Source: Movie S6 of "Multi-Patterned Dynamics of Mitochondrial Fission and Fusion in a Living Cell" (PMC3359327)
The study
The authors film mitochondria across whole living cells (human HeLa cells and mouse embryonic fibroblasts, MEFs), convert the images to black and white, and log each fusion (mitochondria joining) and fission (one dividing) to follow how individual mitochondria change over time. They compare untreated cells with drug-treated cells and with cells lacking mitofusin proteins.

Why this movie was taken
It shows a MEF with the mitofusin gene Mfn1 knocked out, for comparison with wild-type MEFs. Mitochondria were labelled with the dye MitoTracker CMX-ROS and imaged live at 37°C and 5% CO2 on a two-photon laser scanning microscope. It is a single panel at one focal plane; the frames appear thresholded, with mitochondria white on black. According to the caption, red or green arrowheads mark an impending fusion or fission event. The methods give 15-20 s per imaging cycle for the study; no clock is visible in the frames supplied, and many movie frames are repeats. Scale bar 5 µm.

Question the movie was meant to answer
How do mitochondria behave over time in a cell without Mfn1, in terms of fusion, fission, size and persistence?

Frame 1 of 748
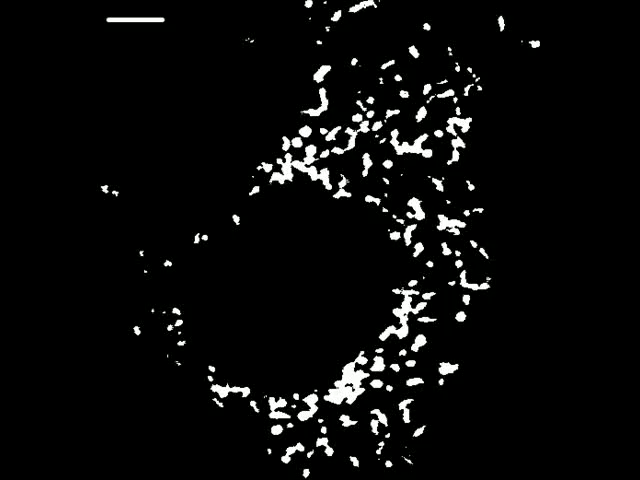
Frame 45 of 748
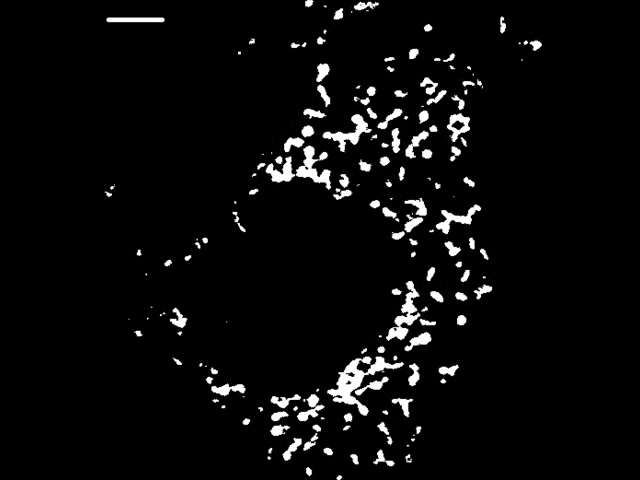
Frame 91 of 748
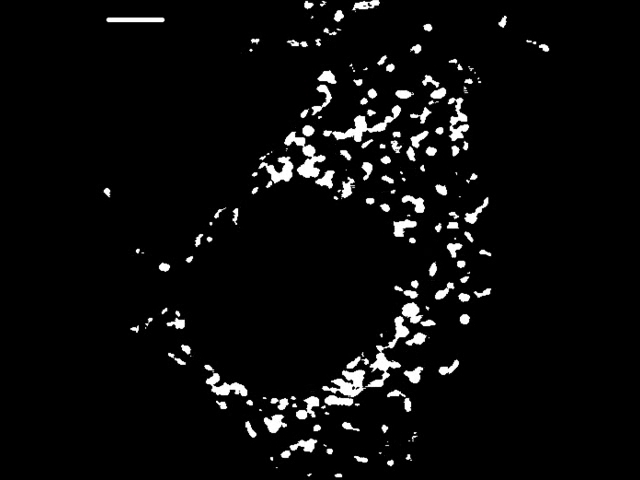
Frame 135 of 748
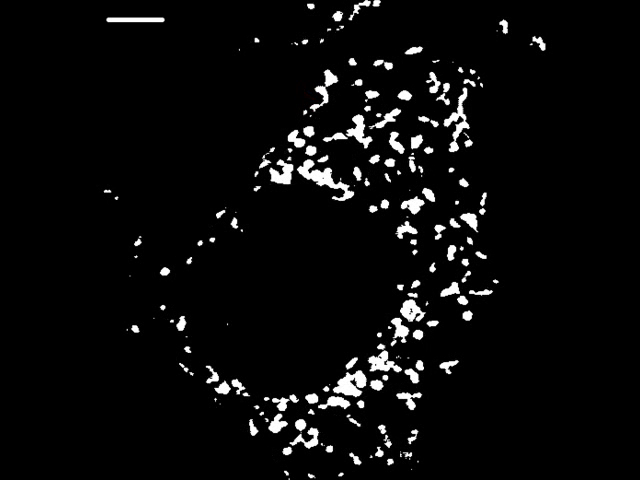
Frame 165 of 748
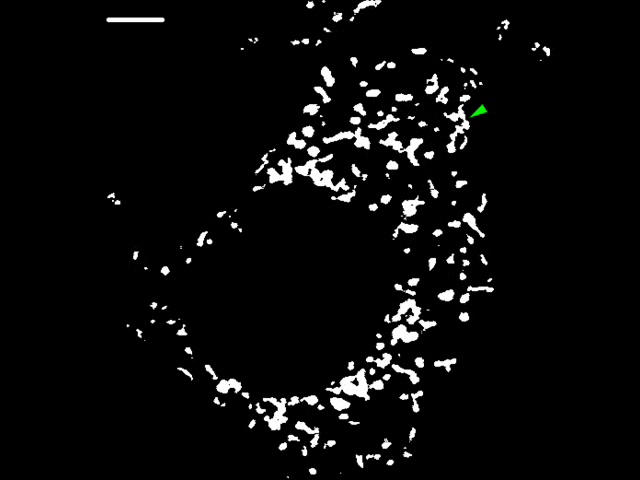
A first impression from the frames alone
Mitochondrial length falls more than apparent joining frequency, while join lifetime looks like wild type. The summary measured a typical longest outline of about 5.8 µm here against 14.5 µm in wild type, a fall of about 60%. Apparent joins per piece fell only from 0.10 to 0.07, about 30%, and short-lived joins were equally common in wild type. Simple loss of fusion frequency therefore may not explain the short mitochondria. Inference: many visible joins may not complete, joining ends may be chosen differently (tip to tip versus side contacts), or a small rate change may shift network size non-linearly. The double knockout still scores 0.03, so part of every count is false contact. Subtracting it would leave about 57% of the wild-type rate, if the false rate is the same in each cell. One cell per genotype makes this a lead only.

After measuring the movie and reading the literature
Missing Mfn1: length-joining mismatch depends on counting
In the one filmed mouse cell lacking the fusion gene Mfn1, mitochondria were much shorter than in the one normal cell, but average piece length and joining fell by similar amounts once false contacts were allowed for, so these films give no good evidence that more than weaker fusion is at work.

Two limits come first. There is one cell per genotype, and no fusion here is verified by mixing of contents. Everything below describes joining and splitting of white outlines in one Mfn1-null cell, one wild-type cell and one double-null cell.

The mutant's mitochondria are clearly shorter. Over 50 distinct frames per movie, area-weighted length falls 66-70%, while joins per piece fall 41-46% in 3 of 3 settings. The first reader's absolute lengths were not reproduced, but the direction was.

The inferred puzzle depends on the counting. Joins per piece belong with mean piece length, not with outlines that hold most of the area. Mean length falls to 0.51 of wild type; joins fall to 0.56, or 0.46 (0.36-0.56) after removing the double-null floor, or 0.36 after removing each cell's own contact null. Joins per micrometre do not clearly differ. Mean area falls further, to 0.33, and subtracting a minimum length restores a twofold gap. So the mismatch is not robust, but proportionality is not proved either.

Much of the count is touching. Sliding pieces by measured steps creates 39% of wild-type, 60% of mutant and 67% of double-null joins, so one common false rate cannot be assumed. Joins separate again at similar rates in 6 of 6 movies, including the double null; equal lifetime therefore says nothing about completed fusion.

Coming apart differs more than joining. At matched size, mutant pieces join 0.8 times as often but split 2.4-3 times as often as wild type. In a simple balance simulation, wild-type joins with mutant splitting give mean area 1.23 µm², mutant joins with wild-type splitting 3.24, against 4.07 for wild type. That model overshoots the measured wild type (2.66), reuses hazards from these movies, and also shrinks if joining alone is halved (1.54). Contacts coming apart may explain the extra splitting, since the double null behaves similarly; but slender pieces show it more than clumps, so threshold dropout or real fission remain open. None was tested.

The source reports 59-77 fusions per mutant cell against 66-123, and infers partial block; size is divided by each cell's maximum, hiding the shortening. Figs 6 and S2, the figures with mutant cells, make no such comparison. Fig S2's wild-type bar conflicts twofold with Movie S2; equal tubule widths favour the movie. The nearest opened theory, PMC3486901, already makes network size follow the fusion-to-fission ratio and warns of false overlaps.

Verdict: shortening seen; the claimed mismatch is probably (65%) averaging and false contact.

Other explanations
Not mutually exclusive; several may hold together.
1. Many visible joins never complete (about 45%). For: contact null and double-null counts. Against: WT joins reverse as often, so this is not specific to the mutant. Completion cannot be seen in binary frames.
2. Real fission per length raised (about 20%). For: size-matched splits 2.4-3 times WT, strongest in slender pieces. Against: double null shows a similar hazard; the source counts 57-71 fissions per mutant cell against 60-108 in WT; interval may differ up to 1.33x (15-20 s).
3. Different joining ends, tip versus side (about 10%). Not tested; most mutant pieces are too round to show a tip.
4. Non-linear network response (about 25%). Known in theory (PMC3486901). In the simulation, halving WT joining took mean area from 4.07 to 1.54 and joins per piece from 0.186 to 0.065: size and joins fell together. No branched-network model was run.
5. Scale error (about 5%). Fig S2 shows the same WT cell with a 4 µm bar that makes it about 2.1 times larger than Movie S2's bar (about 98 vs 47 µm tip to tip, by eye). Equal widths under the movie bars favour the movies.
6. Focus: double-null area swings 21-59 µm², mean 25% per step, so its floor is weak.

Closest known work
Nearest opened: PMC3359327 (source): same cells and modestly lower fusion counts; it lacks the length-versus-rate comparison. PMC3486901 (opened, passages): network size follows the ratio of fusion to fission, with a threshold; it warns that overlaid organelles give false connections in confocal slices. That covers both the non-linear and the false-contact ideas in general; no Mfn1-null measurement in the passages read. PMC5762699 (opened, passages): fits that model to MEFs under paraquat or MFN1 overexpression, not Mfn1 loss. PMC4798454 (opened, abstract): fission may sense length; 1 in 14 neuronal contacts fuses. PMC9783122 and PMC11687706 (not opened, abstracts only): clumping versus fusion with mutant MFN2; fragmented Mfn1-/- MEFs. PMC2172648 and PMC2782069 could not be opened, so a closer result there is not excluded. Left as new: only the size-matched join and split ratios for these two cells, which cannot be separated from contact and threshold effects.

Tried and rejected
Join thresholds: 3 of 3 settings give the same direction. Neighbouring cells removed: same. Scale error as cause of the length gap: unlikely, widths agree; total area over total length suggested wider WT tubules (0.72 vs 0.50), but median skeleton width did not. Join lifetime as a test of completion: rejected, six movies alike. Clumps as sole cause of extra splitting: rejected, slender pieces show it more. Measures against the main reading, kept: area ratio 0.33, joins per area 1.7 times WT, minimum-size offset. Not run: tip-versus-side contacts, branched-network model, size matching with content mixing, more cells.

